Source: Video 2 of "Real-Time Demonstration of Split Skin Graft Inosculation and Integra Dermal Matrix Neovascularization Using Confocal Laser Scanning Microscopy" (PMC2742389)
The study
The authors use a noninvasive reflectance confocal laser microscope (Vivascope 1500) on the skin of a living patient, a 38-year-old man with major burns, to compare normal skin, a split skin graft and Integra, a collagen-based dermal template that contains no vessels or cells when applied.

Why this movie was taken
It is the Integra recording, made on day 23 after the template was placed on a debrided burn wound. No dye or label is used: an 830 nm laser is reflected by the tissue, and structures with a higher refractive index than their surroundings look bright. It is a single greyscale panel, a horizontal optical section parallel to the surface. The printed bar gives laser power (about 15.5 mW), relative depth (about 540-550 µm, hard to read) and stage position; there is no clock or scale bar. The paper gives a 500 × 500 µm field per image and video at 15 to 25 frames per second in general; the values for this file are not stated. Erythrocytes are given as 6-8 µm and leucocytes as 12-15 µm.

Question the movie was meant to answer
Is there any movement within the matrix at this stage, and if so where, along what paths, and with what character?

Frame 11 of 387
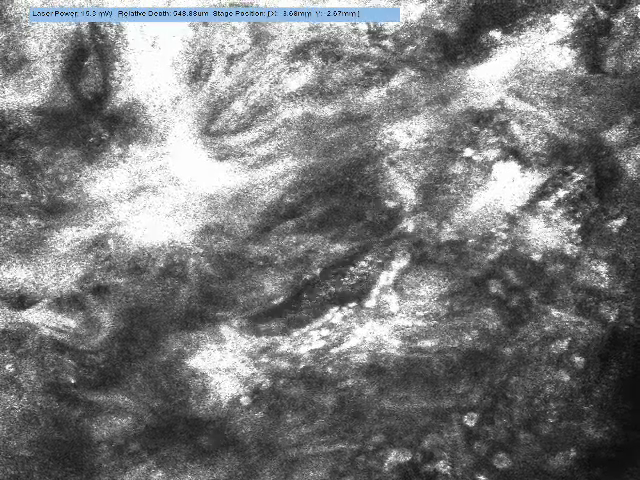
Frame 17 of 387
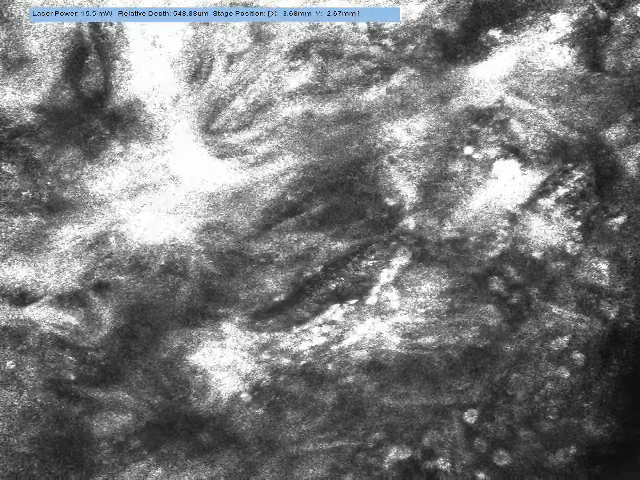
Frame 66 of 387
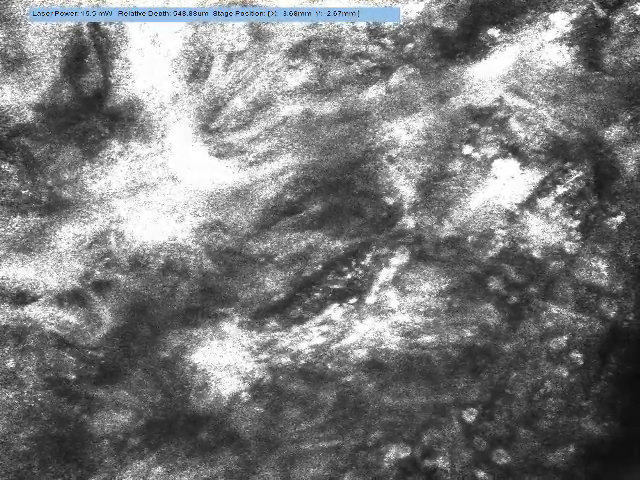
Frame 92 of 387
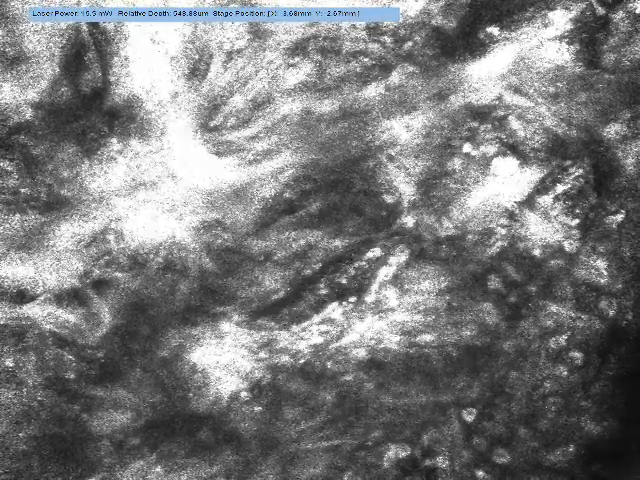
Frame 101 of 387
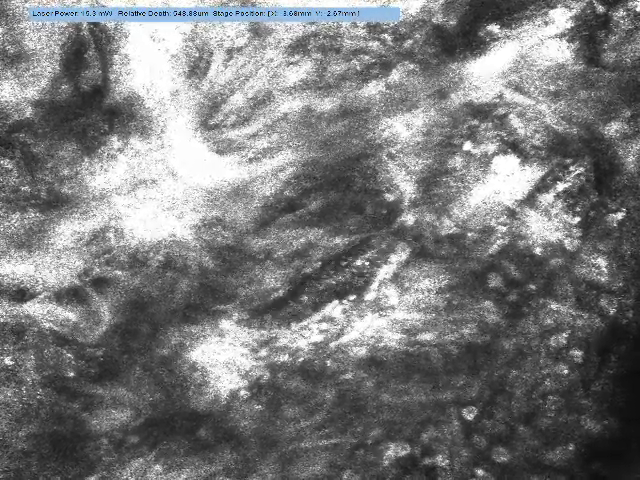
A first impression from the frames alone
Sustained fast turnover of particles confined to one channel: probable blood perfusion inside the template at day 23. Seen: grains inside the channel are rearranged at each image update from frame 11 to the end, while the lower wall row, collagen and round bodies keep their places. Knowledge: Integra has no vessels when applied, and crawling cells cannot rearrange this fast. Inference: erythrocytes are passing through a connected vessel about 30-40 µm wide. No single core grain can be followed, so core speed is unmeasured. One section also cannot show whether the vessel lies in template or in underlying wound bed.

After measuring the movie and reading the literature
Blood flows through one vessel inside dermal template
In a burn patient's dermal template on day 23, bright particles in one channel are replaced at every new image while the tissue around them stays put, which is best read as blood flow in a vessel, as the authors themselves report.

The strongest direct proof of perfusion, net transport of core cells, could not be obtained: no displacement gives a correlation peak between successive images, and no slow core streak beats time-shuffled data. What follows rests on turnover and confinement, in 1 channel of 1 Integra movie.

Integra has no vessels when applied, so blood moving inside it means vessels have connected. The first reader saw grains in one oblique channel rearrange at each update while everything else stayed still, and inferred perfusion. The observation is confirmed and the inference is well supported.

The file shows a new image about every three frames, with near-repeats between. I kept one per update and registered them to the tissue. Against static tissue of equal brightness the channel fluctuates nearly three times as much (SD 15.0 against 5.4), and its pattern correlation between updates is 0.69, while 235 of 235 same-shaped control patches kept at least 0.957. This holds in all eight parts of the movie. In the core, correlation is 0.01 after one update and never above 0.03 over the next sixty; static tissue at the wall gives 0.69. Noise and drift are excluded, and slow to-and-fro motion is unlikely, though oscillation faster than the imaging is not excluded. The active zone is 39-41 pixels wide mid-channel, about 31 µm under an assumed scale, near the paper's 28 µm.

One body on the upper wall is nearly still, then moves to the upper right in uneven steps, frames about 179-225. Its streak score is 54.6 against at most 39.2 in 60 shuffles. Remove those updates and nothing remains, and a second streak on the lower wall failed the test. It is one event. A rolling leucocyte fits, but cell type and adhesion are untested.

The graft and normal-skin movies show only weak or small spots. They are contrasts, with other vessels and tissue, not replicates.

The paper states that on day 23 large vessels of about 28 µm carried very fast, not single-file, blood-cell movement, citing this video. I opened all its figures; those on Integra show acellular template at application and no flow found at day 13. Perfused vessels in Integra were later measured in mice, and leucocyte rolling was recorded by the same optical method in human tumours.

Still open: the vessel's place. One plane, a printed relative depth of about 549 µm and no histology cannot separate template from wound bed. The finding is sound but is the authors' own.

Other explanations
1. Detector noise, speckle or compression: under 1%; 235 of 235 control patches keep r of at least 0.957.
2. Stage or patient motion: under 1%; the surrounding tissue stays correlated after registration.
3. Fluid sloshing or Brownian debris in a closed pore: about 4%. For: core direction unresolved. Against: no recurrence at lags 1-60. Oscillation faster than the update rate cannot be excluded by this test.
4. Lymph flow: about 2%. Against, by inference: dense grains many abreast.
5. Within perfusion, a pre-existing wound-bed vessel instead of a new vessel in the template: about 20%, a judgement, not testable here.

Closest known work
PMC2742389 (opened): same observation and interpretation; only the quantification is added here.
PMC11508499 (passages opened): RBC-perfused microvessels with diameters (about 13-21 µm) and velocities in Integra in mouse chambers, days 10-14.
PMC9463451 (passages opened): leucocyte rolling, adhesion and crawling quantified by the same reflectance method in human skin tumours; nearest to the wall body, different tissue.
PMC12547920 (opened): leucocytes circulating in a human basal cell carcinoma, VivaScope 1500.
Left as new: one possible rolling cell in Integra.

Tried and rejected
Windowed correlation maps failed numerically, replaced in a check. Core velocity by cross-correlation: no peak. Core slow streaks: not above shuffles. Lower-wall slow streak: below the shuffle maximum (30.5 vs 32.7), so the claim of a second body with shared direction is withdrawn. First tracks with a loose window were checked by eye. High-CV spots on edges of round bodies not counted as flow. A last search for rolling in dermal templates could not run.

